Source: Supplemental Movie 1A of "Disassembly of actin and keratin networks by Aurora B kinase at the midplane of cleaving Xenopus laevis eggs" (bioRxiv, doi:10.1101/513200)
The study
The authors use cell-free, actin-intact cytoplasmic extract from Xenopus laevis eggs, and intact eggs, to ask how the bulk cytoplasm is organised in preparation for cytokinesis, and what the Chromosomal Passenger Complex (CPC), which contains the kinase Aurora B, does in it.

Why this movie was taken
It is the control reaction, without inhibitor. Calcium was added to send the extract into interphase, and beads coated with anti-Aurora A antibody serve as organising centres from which microtubule asters grow. Green is F-actin (Lifeact-GFP); red is the CPC (fluorescent anti-INCENP antibody, a probe that also promotes CPC self-activation). Microtubules were labelled too but are not shown here. There are no cells: the field is a sealed layer of extract about 20 µm thick between coverslips, filmed by wide-field fluorescence with a 20x objective at 18-20 °C. Single panel; the label gives 8-48 min, with time zero when the extract was squashed and warmed. About 30 frames; scale bar 200 µm.

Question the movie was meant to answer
How are F-actin and the CPC distributed in the extract around and between asters, and does either distribution change over time?

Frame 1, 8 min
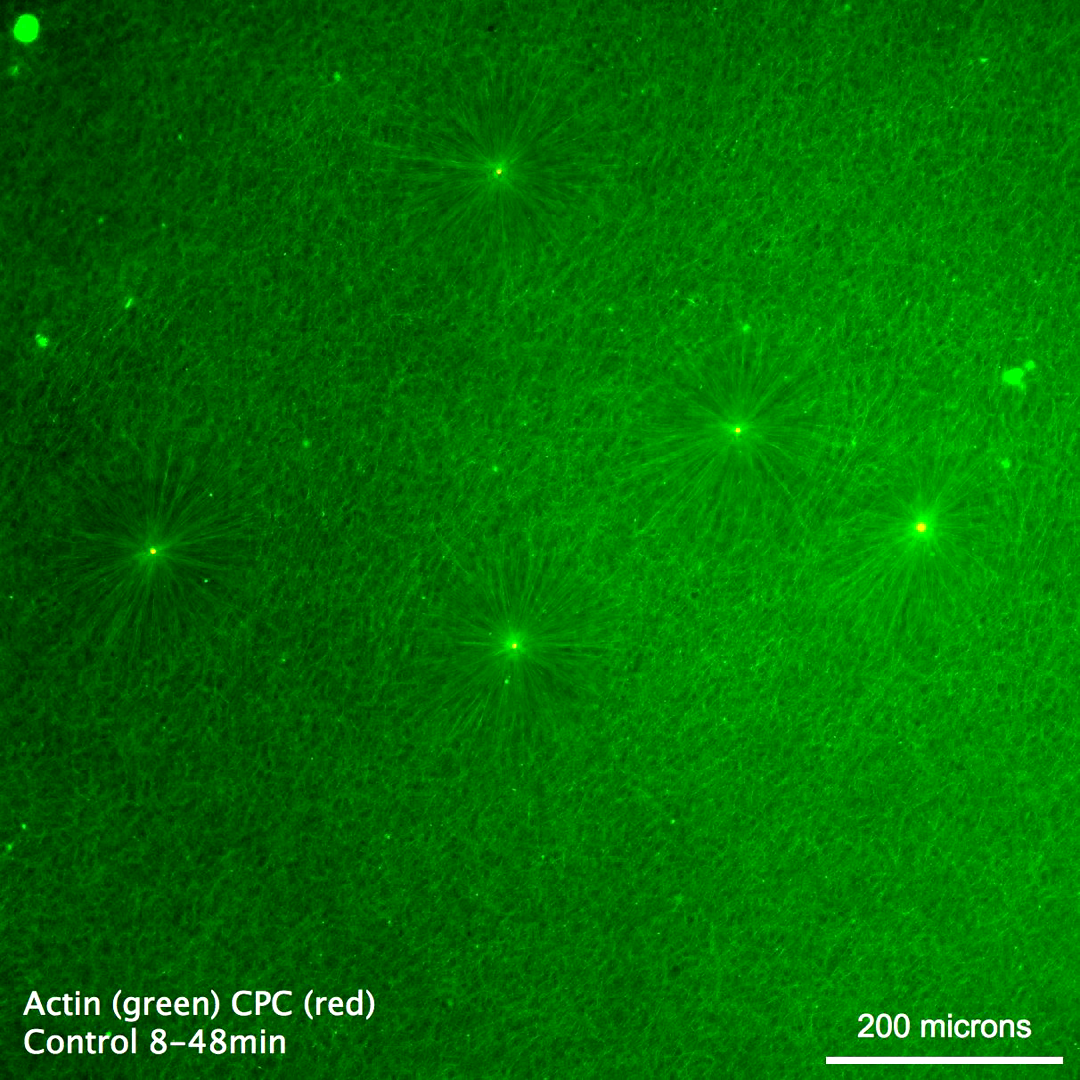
This undiluted egg cytoplasm has no membrane boundaries, yet it keeps the machinery an egg uses to prepare for cleavage. Calcium mimics fertilisation and releases the meiotic arrest, and in the interphase that follows, each anti-Aurora A bead nucleates microtubules that grow outward as an aster. In zygotes, the CPC is recruited where the two asters from the spindle poles meet; it bundles microtubules there and, through Aurora B, helps position the furrow. The bulk cytoplasm also holds a dense F-actin network, and this control asks whether asters and CPC reorganise it.

At 8 min, F-actin already fills the extract as a fine mesh of short, variously oriented bundles. Around all five beads it is instead combed into radial fibres reaching roughly 100 µm, with the mesh looking somewhat depleted between them. The unseen microtubules probably align this actin, by direct crosslinking or by steric guidance and transport, although actin nucleated near the bead could contribute. Even the closest pair, about 175 µm apart, shows no distinct boundary in the actin between them. CPC signal is displayed only at the bead centres, where bead fluorescence or antibody binding could also contribute; elsewhere the display is cut to black, so a weak CPC line would be hidden. The system therefore appears to be in early aster growth, with no strong boundary yet.

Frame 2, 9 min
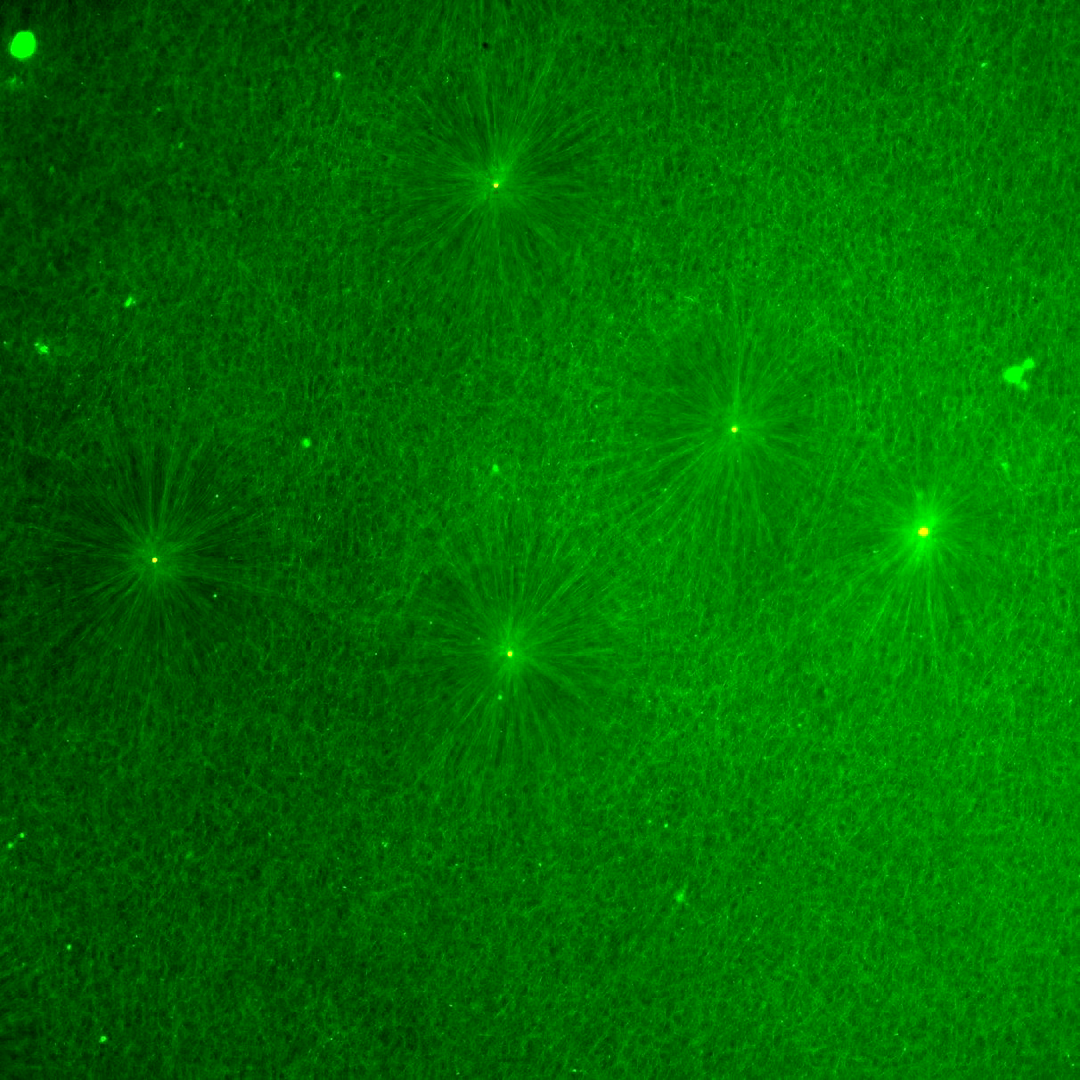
The asters are probably still expanding, and the surrounding F-actin is being reorganised as their fronts advance. Around most beads the combed actin now extends roughly 120 µm, up from about 100 µm. That gain of some 20 µm in little more than a minute fits the roughly 20 µm/min at which microtubule asters grow in other egg extract work [PMC5207775], although the fading edge makes it approximate. Such speed over this distance favours growing microtubules aligning pre-existing bundles, rather than actin filaments elongating all the way from the bead. Beyond the asters, the mesh remains randomly oriented.

The upper and left beads shift by about 7-12 µm, but some nearby particles drift similarly, so bulk flow of the extract explains this better than aster-generated pulling. Between the closest pair, the radial arrays now nearly meet, yet the actin shows no clear gap there. CPC signal is still displayed only at the beads; with the rest of the channel cut to black, weak early recruitment at a boundary cannot be excluded, but none is strong yet.

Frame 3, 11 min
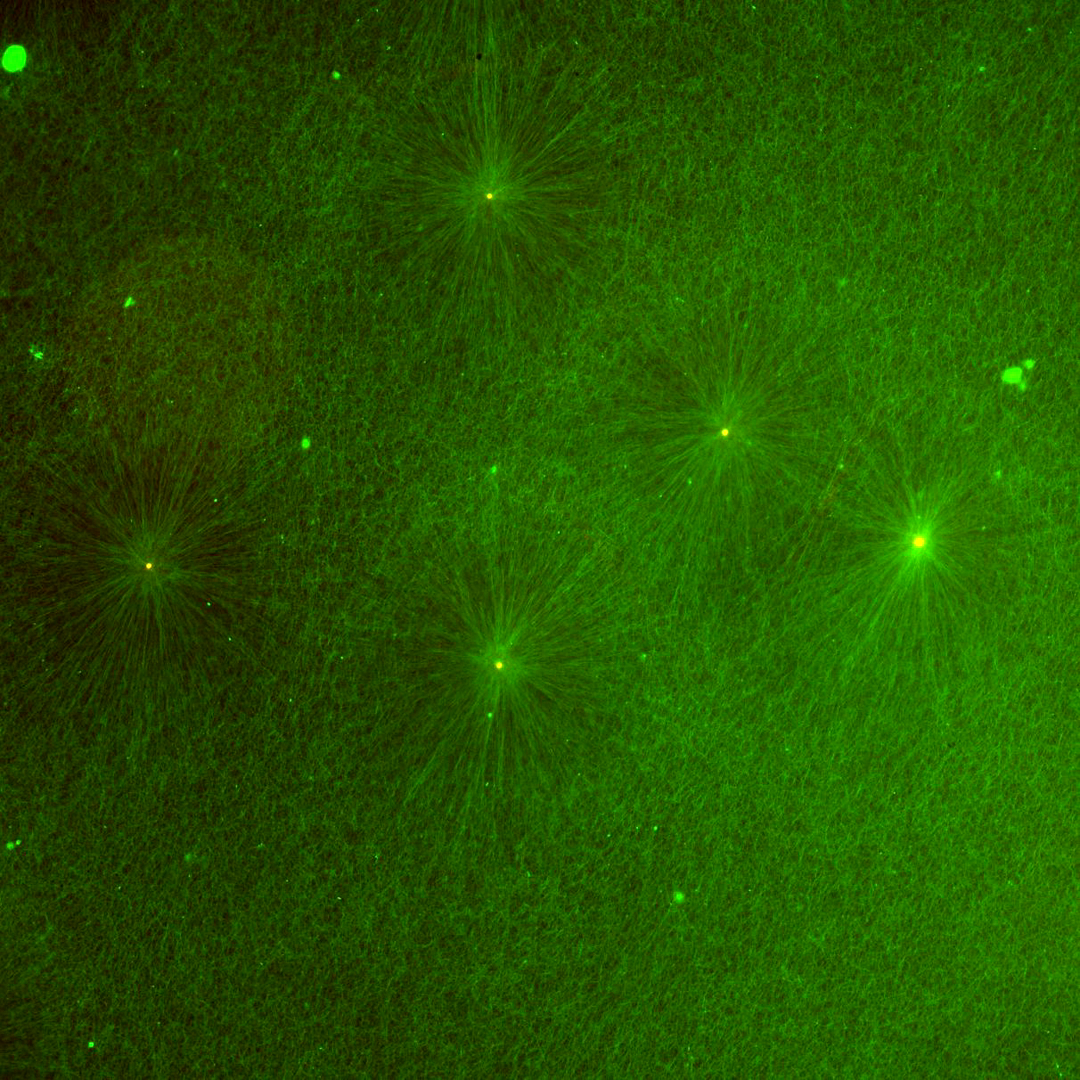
The CPC is now being recruited where asters meet. Between the closest pair, a faint CPC streak lies near the midpoint, perpendicular to the line joining the beads; its clearest part is roughly 35-40 µm long. That is where antiparallel microtubule plus ends should overlap, and local Aurora B self-activation, promoted here by the antibody, could amplify the first binding. Weaker streaks lie midway between the central and lower asters and in an arc beyond the upper aster, so recruitment starts at several boundaries at about the same time. CPC background rises across the whole field because the display changes, so only local contrast is informative and the streaks may have begun slightly earlier.

A diffuse disc about 175 µm wide is now visible in the CPC channel above the left aster. The same disc is already present at 8 min in the microtubule movie of this field (Movie 1B), with no microtubules radiating from its centre, so an out-of-focus droplet or debris is far more likely than CPC activation or a hidden bead.

The combed actin has spread a little further, but no cleared band accompanies the new streaks. CPC recruitment therefore becomes visible before any obvious actin loss at these boundaries.

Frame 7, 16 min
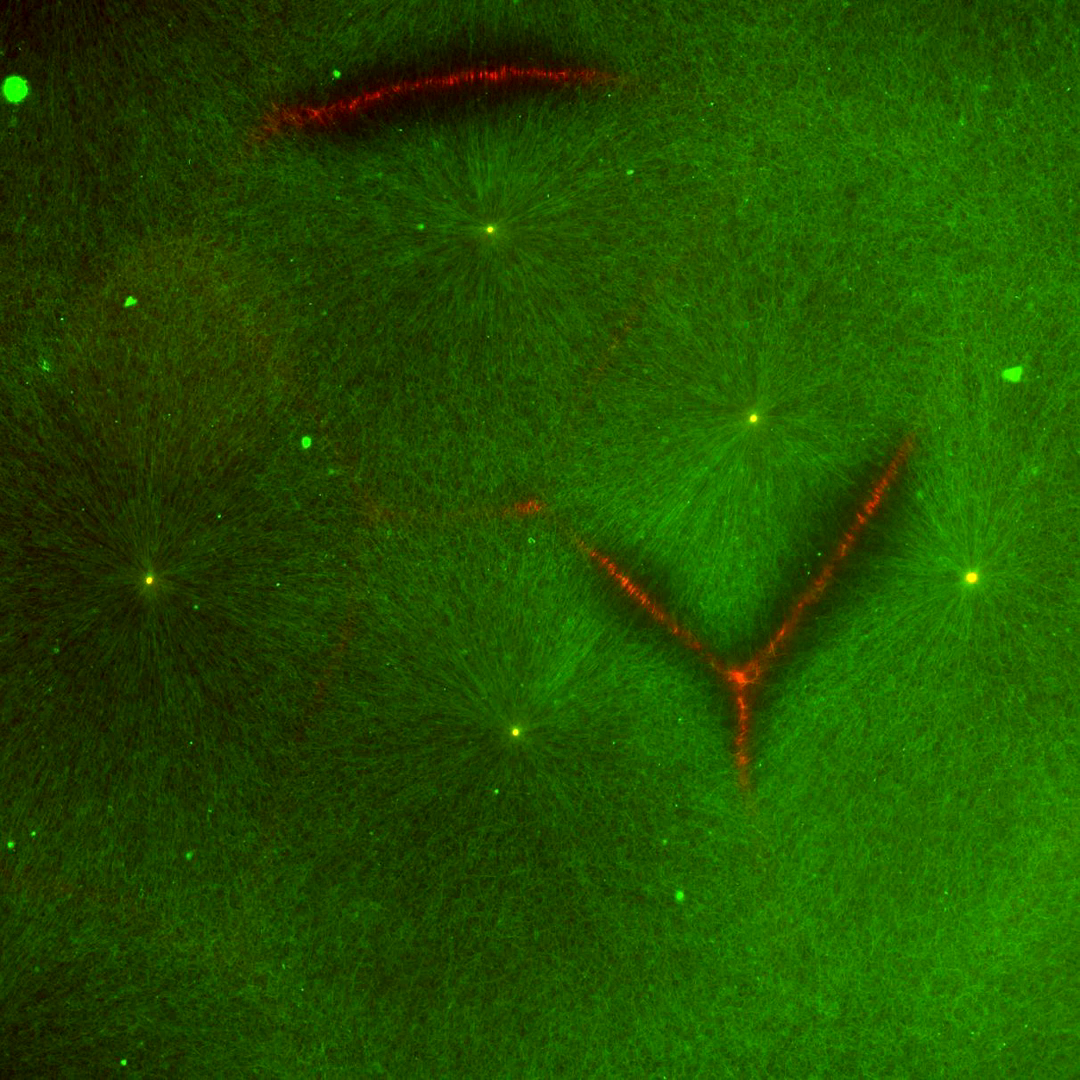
The CPC now marks boundaries between neighbouring asters, and F-actin is lost beside it. The CPC line between the central and right asters strengthens from 12 min, then joins the central-lower and lower-right lines at a three-way junction, while the arc above the upper aster brightens where it meets an aster centred out of view. Much fainter CPC lines already run along almost the full length of the upper-central, left-upper and left-lower boundaries by 15-16 min, so most of the partition is sketched early and only its oldest parts are strong. Short striations across the strong lines fit CPC-coated antiparallel microtubule bundles, with Aurora B self-activation probably amplifying recruitment.

F-actin first dips at the closest pair at about 12 min, roughly a minute after CPC is seen there, and by 16 min a zone roughly 65-75 µm wide is depleted around the strongest lines. The faint boundaries show little loss, so CPC recruitment again comes first and a weak line is not enough for obvious clearing. The cleared zone extends beyond the CPC, which fits a diffusible Aurora B-dependent signal, local disassembly or contraction away from the boundary.

The central and right beads separate from about 190 to 230 µm, and the lower bead moves nearly 60 µm, while many particles, perhaps stuck to glass, stay put. Actomyosin pulling away from the weakened zone is likely, and dynein probably contributes: in similar extract, blocking either system only partly stopped aster separation [PMC7759381].

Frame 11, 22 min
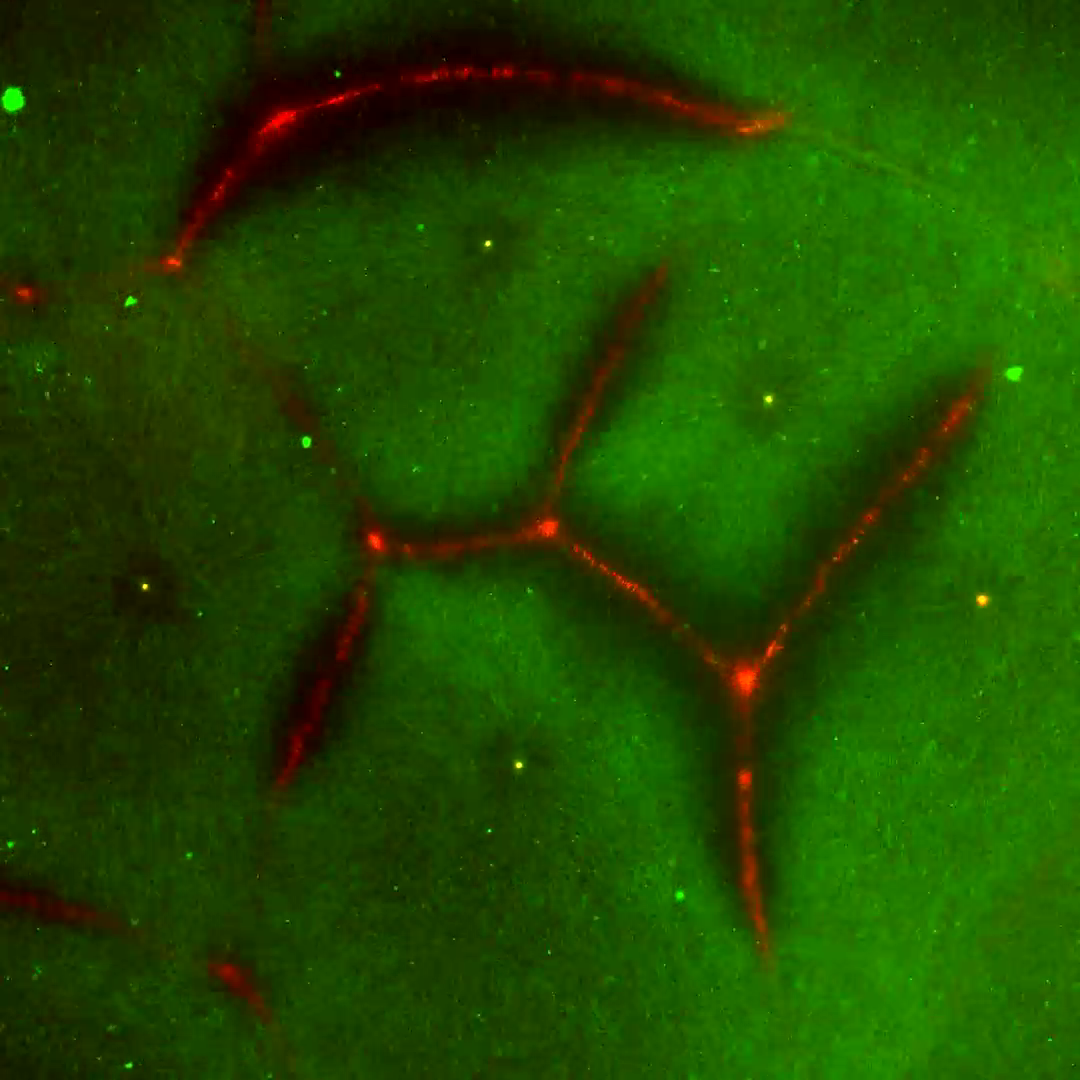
The asters are now being partitioned by an almost continuous CPC network, and F-actin is lost along each boundary where the CPC becomes strong. Lines that were faint at 16 min, between the upper and central asters and between the left and lower asters, brighten first near their middles, clear visibly by 19-20 min, then join junctions. The strong parts of older lines advance by about 75-150 µm, up to roughly 25 µm/min, and their cleared zones reach roughly 85-110 µm. In Movie 1B of the same field, the microtubule fronts have already met and stopped along these boundaries by about 16-18 min, so this advance is more probably CPC amplification spreading along existing contacts, helped by Aurora B self-activation, than asters meeting along new stretches.

CPC striations compact into a narrower line with bright foci, probably as bundles coalesce. The lower bead retreats about 28 µm, the central and right beads about 20 µm and the upper about 12 µm, while many particles stay fixed, which supports contraction of the remaining actin away from weakened zones.

Actin next to all five beads, brighter than its surroundings at 16 min, is now dimmer than actin 50-70 µm away. This loss is broad enough to be real, through local disassembly or outward transport. The fading of fine radial fibres after 18 min is less informative, because the image also softens.

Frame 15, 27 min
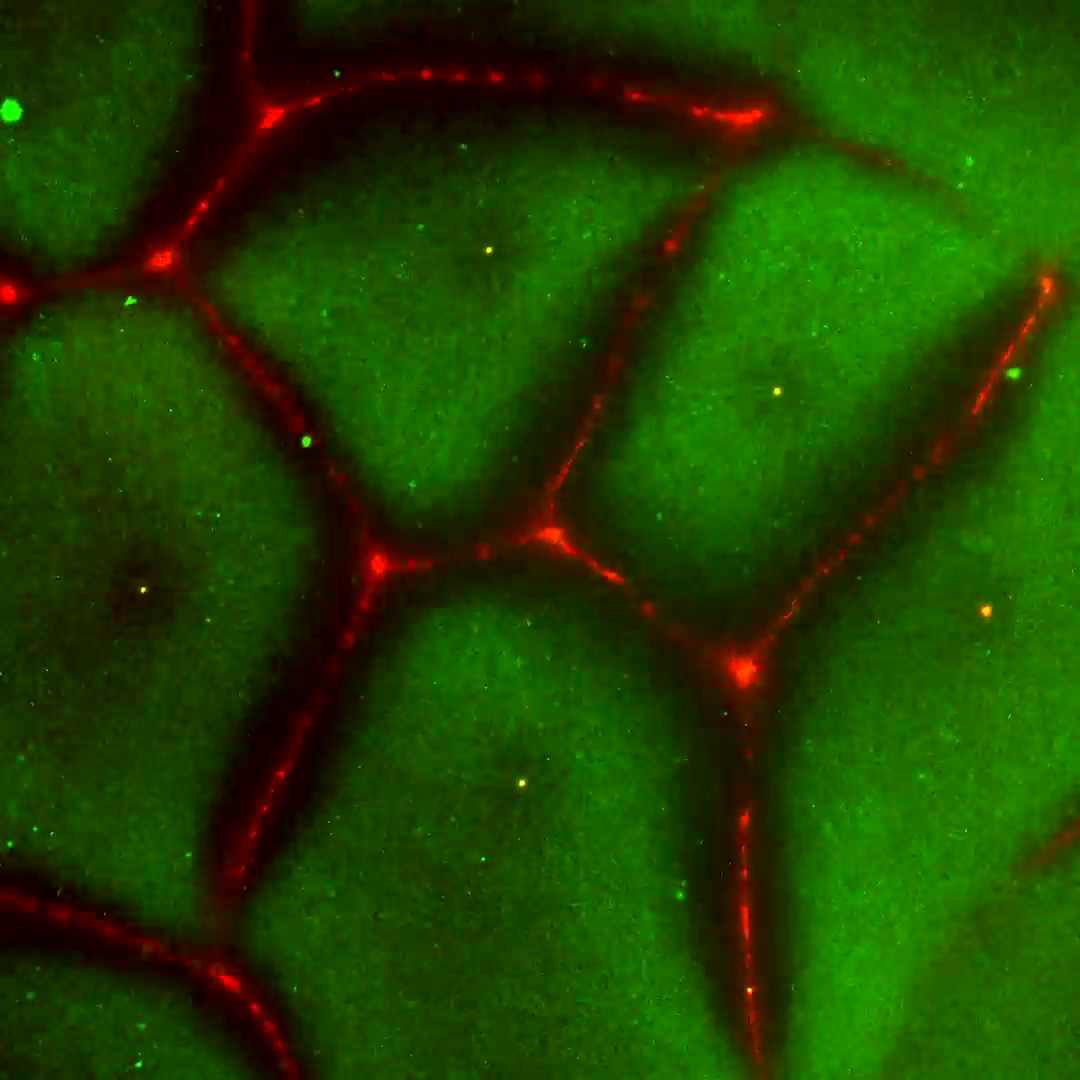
The CPC network is closing gaps and dividing the cytoplasm into F-actin-rich islands, each organised by an aster. The strong CPC along three boundaries advances by roughly 80-110 µm, about 15-20 µm/min: upper-central, left-lower and central-right. On upper-central and left-lower it follows lines that were already faintly CPC-marked by about 16 min, so local amplification is spreading along existing aster contacts, probably through Aurora B self-activation. The left-upper boundary strengthens along its whole length and joins the junction above it, and central-right connects to a CPC focus that appeared ahead of its tip, so strengthening does not only spread from existing strong lines.

At the faint boundary beyond the upper line's outer end, CPC was weakly present by about 19 min; F-actin persists and may be slightly enriched at 22 min, then thins by 26-27 min as CPC strengthens. The first CPC thus precedes clearing by several minutes, while strong CPC and clear actin loss arrive almost together. Younger cleared zones catch up with older ones, which widen less, suggesting the clearing signal has limited reach.

Mature CPC lines break into foci and thin fibres, probably coalescing bundles. The lower bead retreats another 15 µm or so, and one junction shifts toward it while nearby particles stay fixed, consistent with unbalanced actomyosin pulling.

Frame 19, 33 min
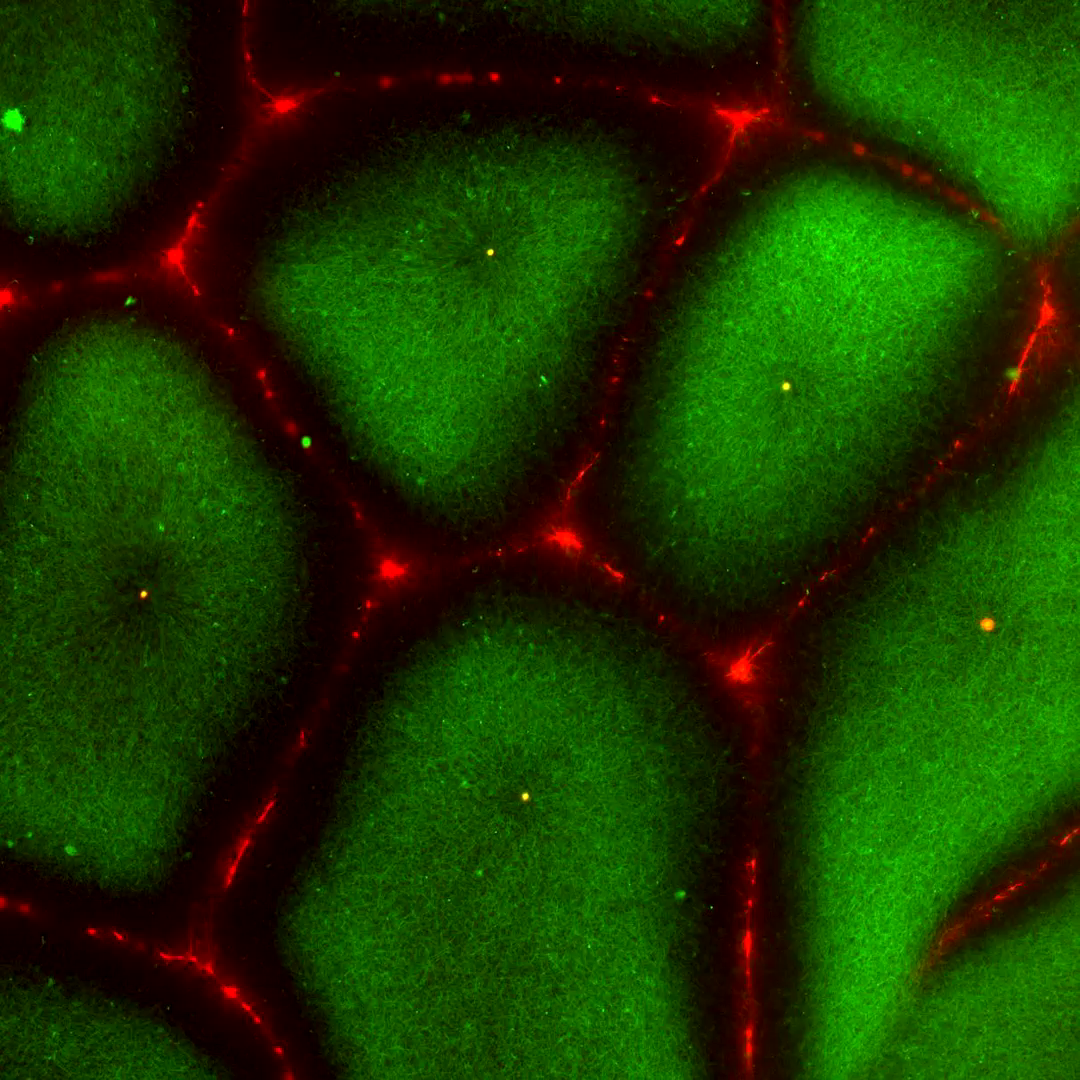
The CPC network is now almost closed, so F-actin is being confined to separate aster-centred islands. The strong upper-central and left-lower lines reach their neighbouring junctions, and the line around the central aster's outer side strengthens and clears mainly after 29 min, leaving only a small gap. A branch at that line's inner end, only faintly marked at 16-19 min, strengthens at about 30-31 min and already has a clear actin gap by 33. Beyond the right aster, strong CPC advances about 130 µm, roughly 24 µm/min, and actin opens behind its tip. This boundary too carried a faint CPC line by about 17-19 min, where microtubule fronts had already met in Movie 1B, so spreading amplification along an existing contact explains the advance better than asters newly meeting.

Younger cleared zones still widen while the lower and right beads retreat about 12 µm from established boundaries and glass-bound particles stay put. Continued contraction is likely, with local disassembly possibly contributing.

CPC whiskers splay from junction foci, probably microtubule bundles coalescing. Fine radial actin is resolved around the beads in this sharper frame, so the earlier fading of those fibres was probably largely image softening. The loss of actin next to the beads was not: it remains dimmer than its surroundings at all five, most strongly at the left bead.

